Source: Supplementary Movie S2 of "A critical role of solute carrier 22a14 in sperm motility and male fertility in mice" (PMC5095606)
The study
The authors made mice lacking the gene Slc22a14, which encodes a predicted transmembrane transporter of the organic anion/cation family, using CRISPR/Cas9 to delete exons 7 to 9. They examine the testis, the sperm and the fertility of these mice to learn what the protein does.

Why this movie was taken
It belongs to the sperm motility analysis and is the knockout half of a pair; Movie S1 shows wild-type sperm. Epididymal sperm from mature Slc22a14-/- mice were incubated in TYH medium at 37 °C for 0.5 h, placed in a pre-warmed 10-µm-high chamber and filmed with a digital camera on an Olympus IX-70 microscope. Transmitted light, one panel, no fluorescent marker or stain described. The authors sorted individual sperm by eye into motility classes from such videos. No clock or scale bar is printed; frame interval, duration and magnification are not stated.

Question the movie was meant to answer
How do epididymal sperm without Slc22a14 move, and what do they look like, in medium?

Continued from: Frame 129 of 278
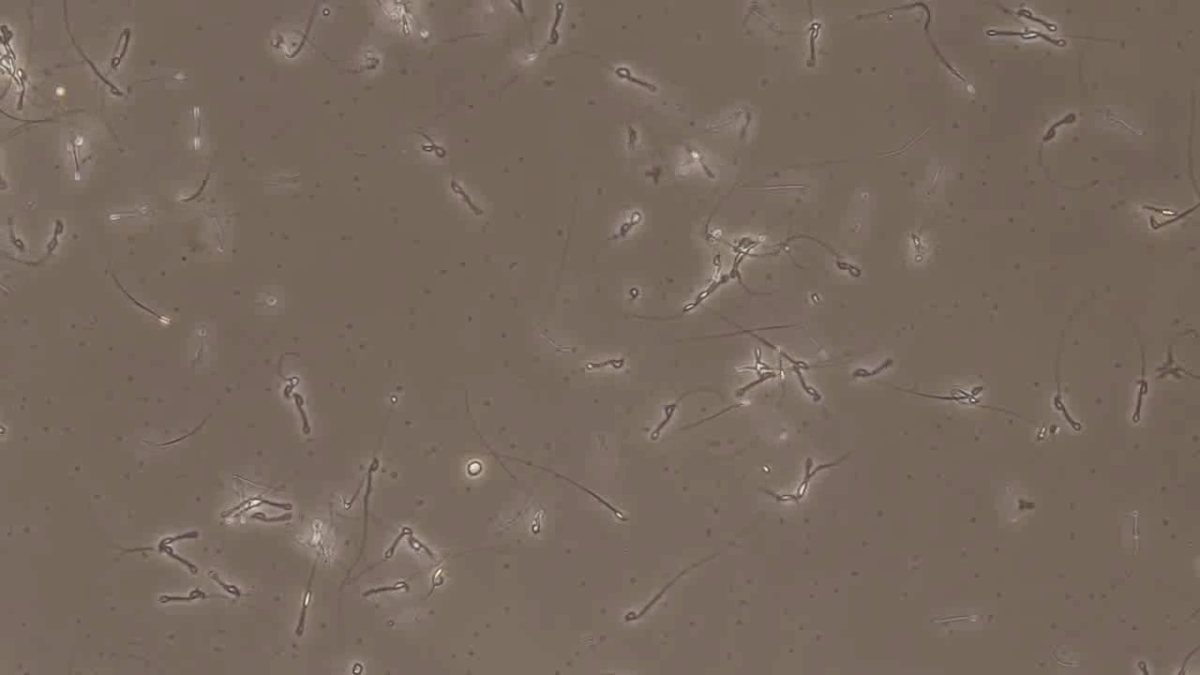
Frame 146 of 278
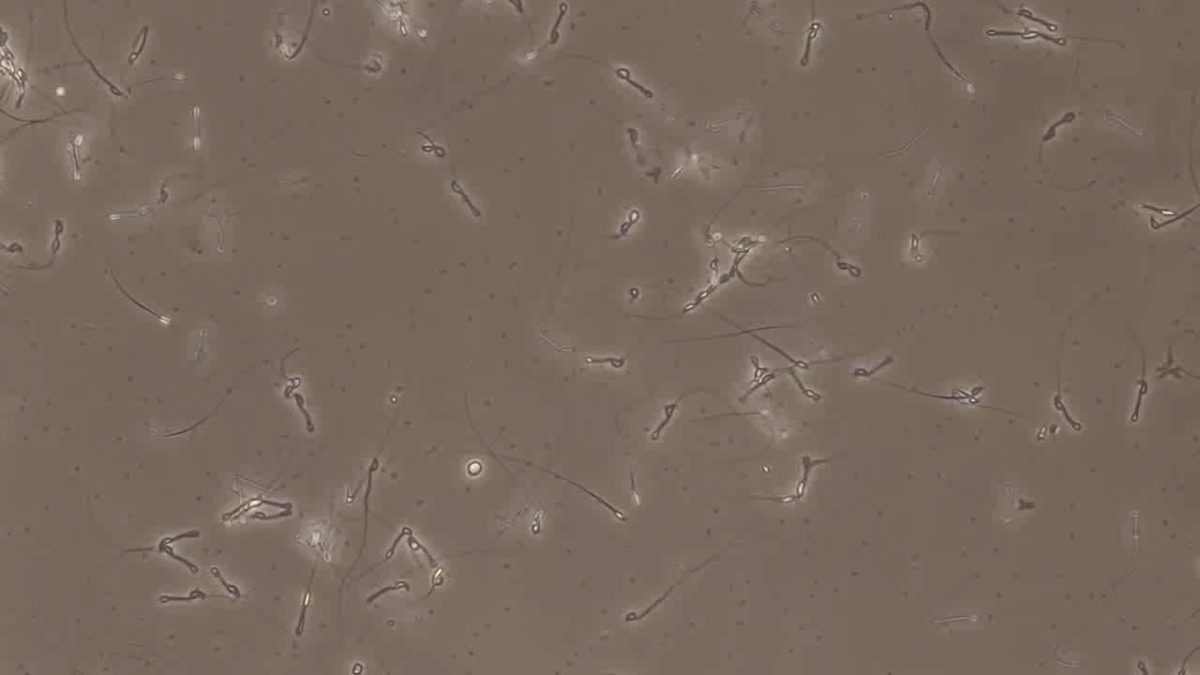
The central swimmer among these knockout sperm still moves on, but contact now seems to steer it. Its bright head first edges along the old line, then slides past the lower cluster on a shallower course as its shaft swings round. It gains only about half a rod length. Brushing the cluster or the glass would redirect so weak a beat. The lone swimmer near the upper left keeps bending hard and gains about half a rod length against the drift of the medium.

The central tumbling sperm goes flat, upright, end-on and flat again, with its knob hardly moving. The hooked cell below it is hooked, straight, reduced to a spot, hooked again, then upright, and by then it lies about a rod length further on. Earlier shifts the same way, away from the tumbling cell, show that this is real displacement: a sharply bent cell can travel while it rolls.

In the adherent pair below the lower cluster, one flagellum stretches out and sweeps at the lower end and another closes as a loop beside the rod while the bases stay put, so dynein still bends both strongly. Many others stay put.

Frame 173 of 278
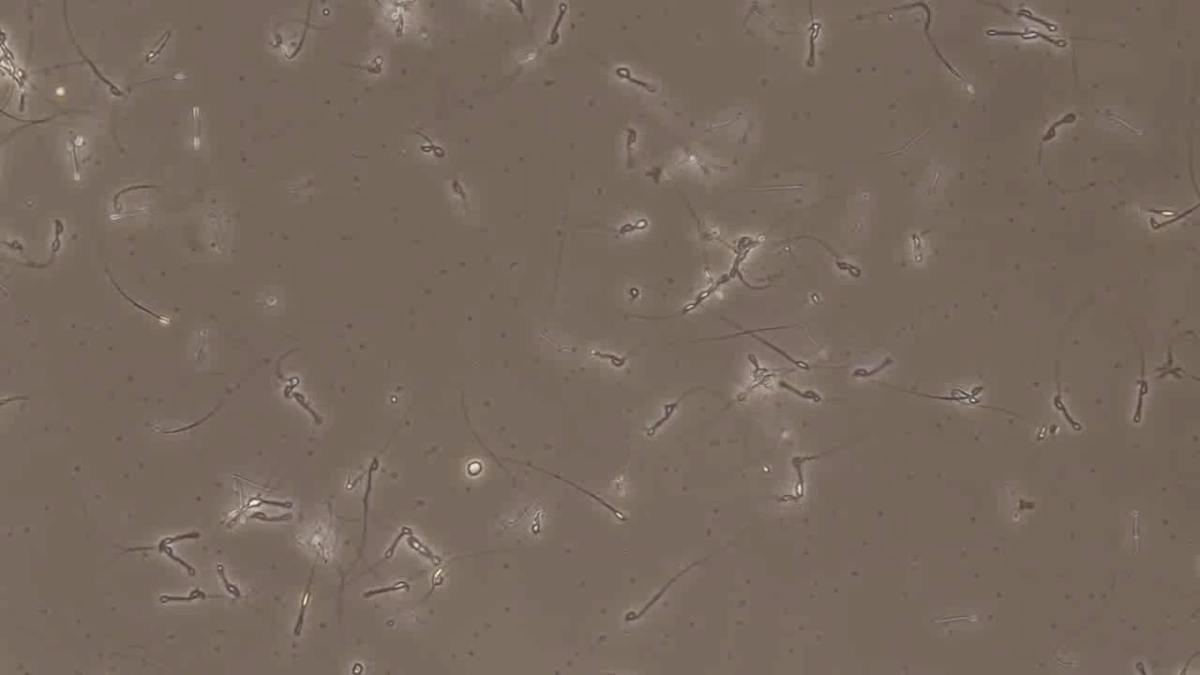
The active knockout sperm keep beating, and most strokes still turn into rocking and tumbling. The central tumbling sperm tilts, flattens, turns end-on and flattens again around its knob, while the knobbed neighbour above it alternates repeatedly between two tilts. Such reversals without travel fit continuing dynein-driven bending against a fold or an attachment.

The lone swimmer near the upper left is the exception: it passes over a fixed sperm head-first, gaining more than a rod length against the drift. The central swimmer's head comes up against the lower cluster and is lost among its rods, where a thin tail then projects from the cluster's near end; probably it is crossing the cluster as it earlier crossed a neighbour. The short cell that comes into focus below the cluster, stands upright and fades is another sperm, since both are seen together.

In the adherent pair, a flagellum swings in from an outstretched position, forms a closed loop beside the rod, then opens again, with the rod nearly stationary. The hooked cell straightens and fades after a further short shift. Many others stay put.

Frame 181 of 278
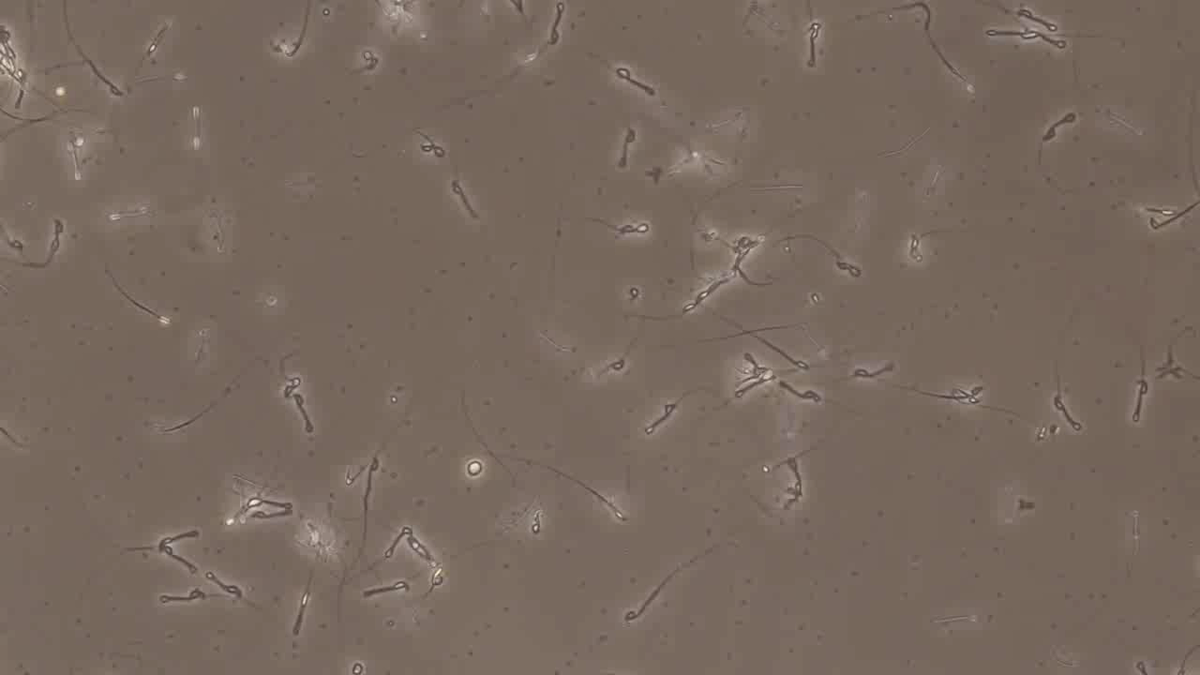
The active knockout flagella keep cycling through the same strokes, so dynein still has fuel. The central tumbling sperm lies flat for the first part of the interval, then foreshortens, swings to a downward tilt about its knob and foreshortens again. Its neighbour above steepens and then levels around a fixed point. The lone swimmer near the upper left keeps edging forward past the fixed cell it overlapped, its long tail trailing, so the lack of travel elsewhere is not shared by every cell.

The hooked cell, which had faded, returns as a hook, then straightens and dims again, supporting a bend that recurs with beating or rolling. In the adherent pair, the thin flagellum closes beside the rod, swings outward and loops again.

A bright head comes into view within the lower cluster, where the central swimmer was lost; it is probably that cell working through the rods. Near the right of the central clusters, a knobbed cell tilts into focus and shows a thin tail leaving to the side, consistent with a tail angled at the fold. Many others stay put.

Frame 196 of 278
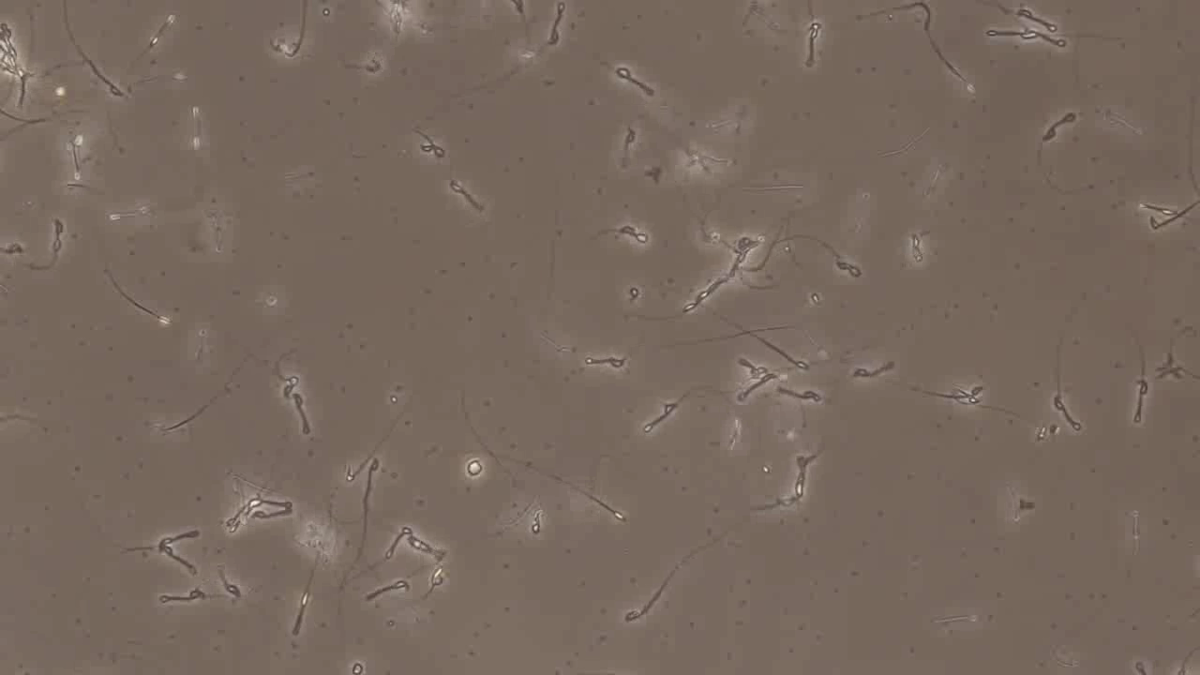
The active knockout sperm keep up their strokes, so ATP supply and dynein still support cyclic bending. The central tumbling sperm runs a full cycle, tilted, flat, upright and flat again, its knob almost fixed, though each cycle now takes about eleven frames instead of the eight it needed early on. Its neighbours keep their shorter cycles, so this slowing belongs to one cell rather than to the whole field.

At the upper cluster, thin flagella sweep out to the side and withdraw while the rods stay put. At the adherent pair, a long flagellum curls out from the lower end of the rod, while a second thin process leaves the opposite, knobbed end, so two attached sperm pull against each other.

Two cells do gain ground. The lone swimmer near the upper left moves on about a rod length against the drift. From the lower cluster, a short rod with a thin tail swings free and comes to lie clear of it, so one member of that group was only loosely held. Many others stay put.

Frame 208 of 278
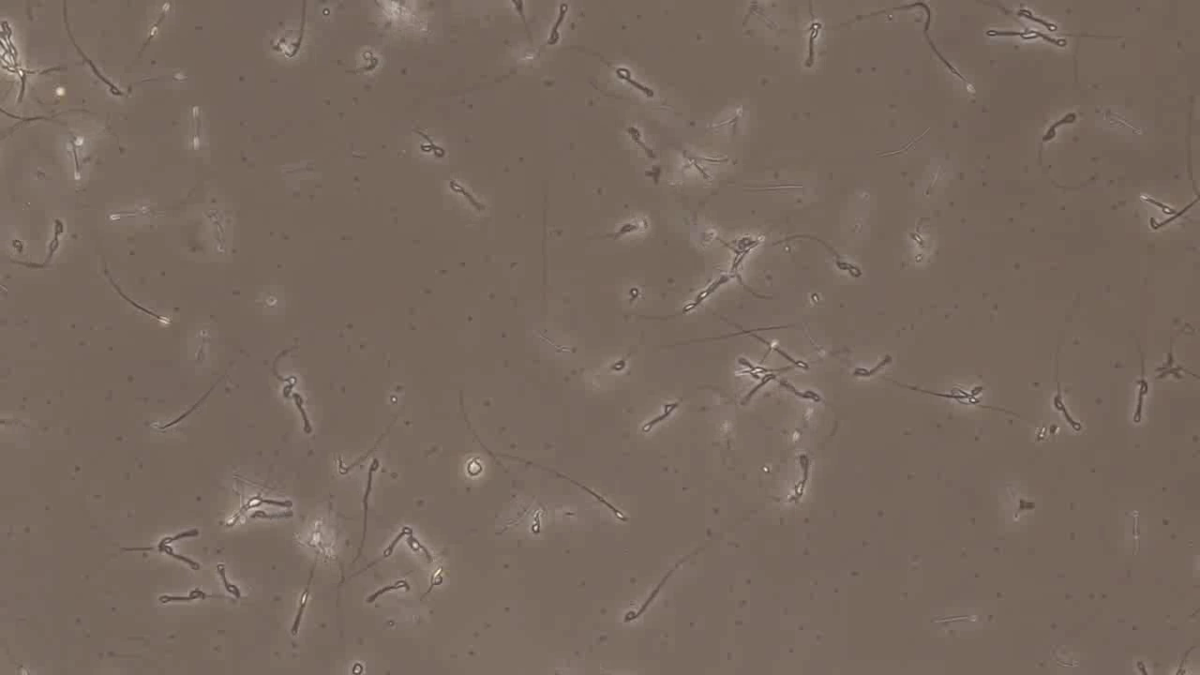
The active flagella still cycle over this interval. The central tumbling sperm runs from flat through foreshortened, upright and foreshortened to flat again, then begins another turn with its knob hardly moving. The knobbed neighbour above it reverses between its two tilts on its own schedule. Such independent timing points to each cell's own dynein-driven beat, with thrust lost at a fold or attachment, rather than shared flow.

At the adherent pair, thin processes at the lower end fan out and retract, a loop closes beside the rod, and a long flagellum then arcs from the knobbed end.

From the upper side of the lower cluster, a bright head on a thin shaft comes into focus and edges away. It is probably the central swimmer, having worked through the rods, but free debris now drifts upward at a similar pace, so this gain alone does not prove thrust. The short rod that left the cluster first moves away from it, then turns back and begins to rise alongside, by nearly a rod length. The lone swimmer near the upper left crosses past its fixed neighbours. Many other cells stay put.

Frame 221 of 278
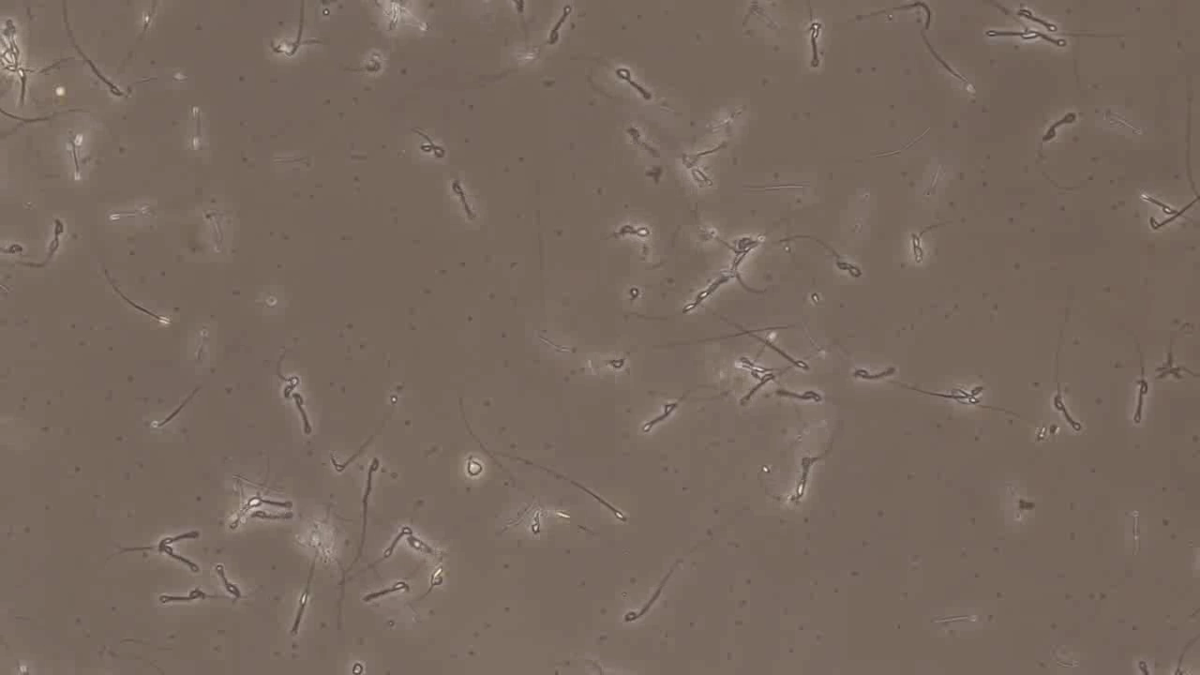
The active knockout flagella keep their rhythm, so dynein is still being fuelled. The central tumbling sperm stands upright, turns end-on, stands upright again and foreshortens, its knob scarcely shifting. Its knobbed neighbour passes its steep posture at about the same moments, but the two keep different cycle lengths, about ten frames against eight, so the match is passing and each cell beats on its own.

One short cell makes clear progress. The rod that came free of the lower cluster climbs past it with its tail trailing, going in and out of focus as it rolls, and covers nearly two rod lengths. Debris drifts the same way at under half that pace, so the beat must add thrust, even in a cell with the short, knobbed look.

At the adherent pair, a thin flagellum bows into a closed loop beside the rod and then reopens, while the rod barely moves. Above it, another short cell sharpens and dims in almost the same place, which fits rocking through the focal plane. The bright head above the lower cluster edges on slightly, at about the pace of the debris. Many other cells stay put.

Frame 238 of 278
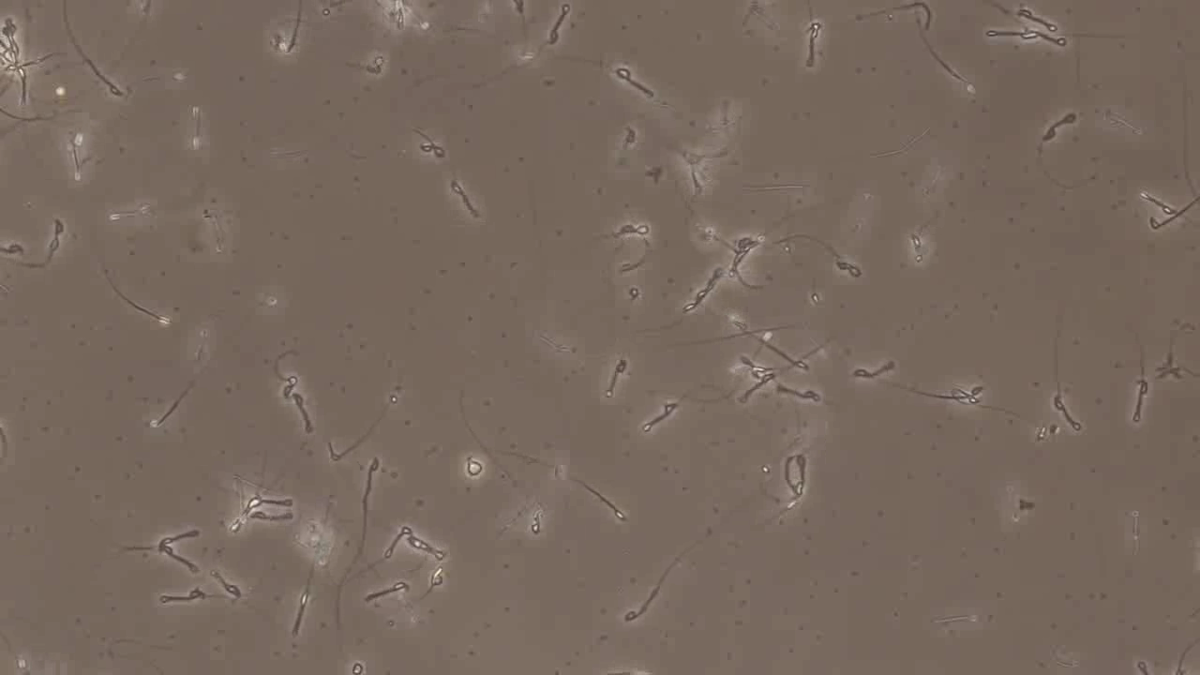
The active knockout sperm are still converting most strokes into turning. The short tumbling sperm goes from foreshortened to flat, upright, foreshortened and flat again, then stands upright, all around a nearly fixed knob. At the adherent pair, a loop closes beside the rod, opens and closes again. Dynein therefore still has ATP, and the bends are reversible rather than fixed.

A third short cell, beside the upper cluster, curls into a tight C, shrinks to a spot, then returns as an open hook. That pattern again fits a bending shaft rolling through the focal plane.

Three bent or short cells can now be told apart by their travel. The rod freed from the lower cluster moves on by more than a rod length toward the upper cluster, blurring as it rolls. The bright head beside it is a separate cell and hardly moves. The hooked cell, seen as a faint head, rises about a rod length onto the long-tailed sperm's flagellum, faster than the debris drifting the same way, so it is probably still swimming weakly. Many others stay put.

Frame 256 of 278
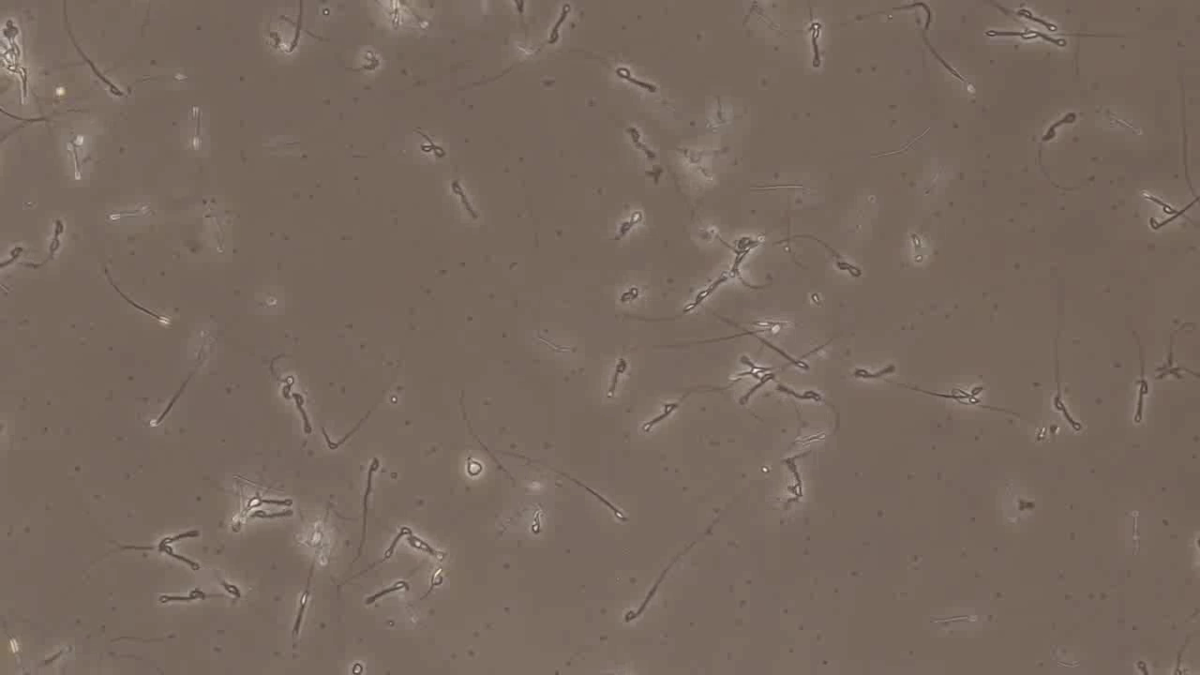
The active knockout sperm keep beating to near the end of the movie, so fuelled dynein still bends the axoneme, but most strokes keep reversing instead of adding up to travel. The central tumbling sperm passes twice from upright through flat and back to upright, with its knob held in place, and its neighbour again swings between flat and steep. At the adherent pair, the loop opens and closes, and a thin flagellum juts from the lower end.

The third short cell beside the upper cluster uncurls into a straight rod and moves down by about a rod length, against the drifting debris, until it reaches a fixed body and stays beside it, curling and turning. Its bend changes with beating or rolling, although a fold could be hidden edge-on.

Between the central clusters, the rod that left the lower group draws level with the bright head and overlaps it. The bright head itself edges on slowly away from the lower group at about the pace of the debris. The hooked cell, fading in and out, moves sideways along the long flagellum by most of a rod length. Many others stay put.

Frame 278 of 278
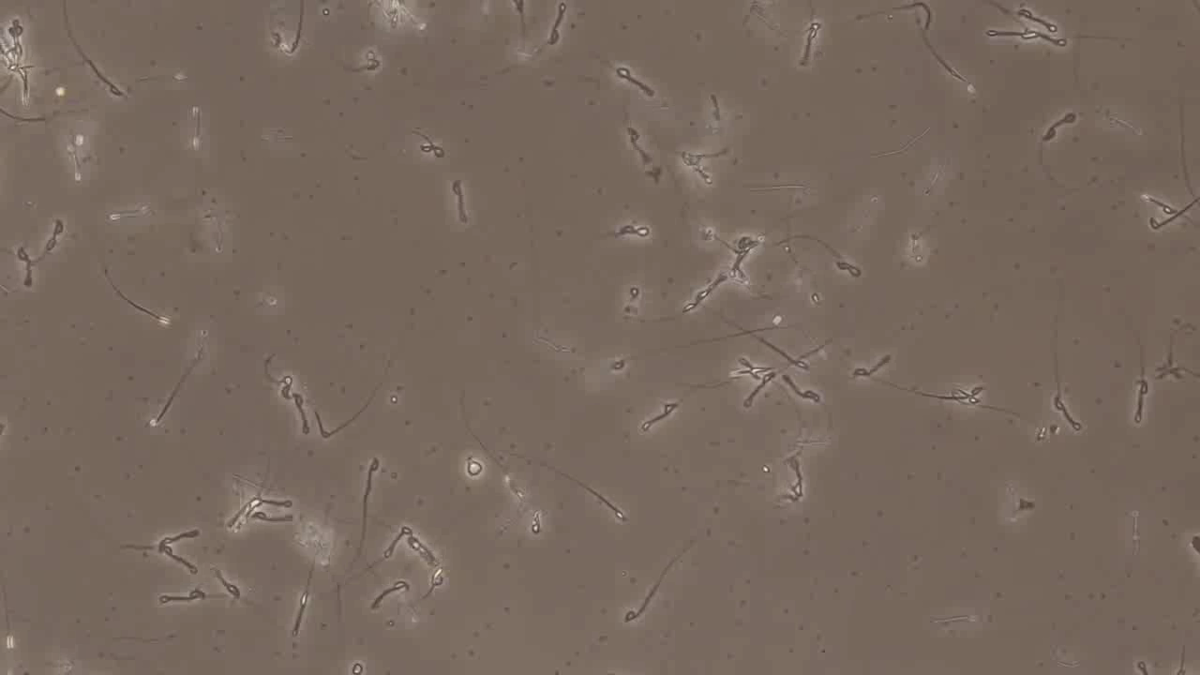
The active knockout sperm still beat at the end of the movie, so their dynein remains fuelled, but most strokes do not add up to travel. The tumbling sperm goes from upright to flat, upright, flat and end-on again around its fixed knob, now taking about eleven frames or more per cycle, and the upper-left rod tips between the same two angles. At the upper cluster a thin flagellum sweeps out and retracts while its rods stay put.

Toward the lower left, a long tail lifts into a wider curve while the sharp angle at its junction with the rod persists: a lasting kink, probably near the annulus, on a tail that still moves. That cell and the bright head between the clusters shift slightly upward at the pace of the debris, so their movement may be passive.

Overall, Slc22a14 loss leaves many axonemes working but progress very poor, with many tails angulated. Later work identified SLC22A14 as a mitochondrial riboflavin transporter supporting fatty acid oxidation in mouse sperm (PMC12784946), so energy shortage may contribute; this movie cannot separate it from the kink or adhesion.

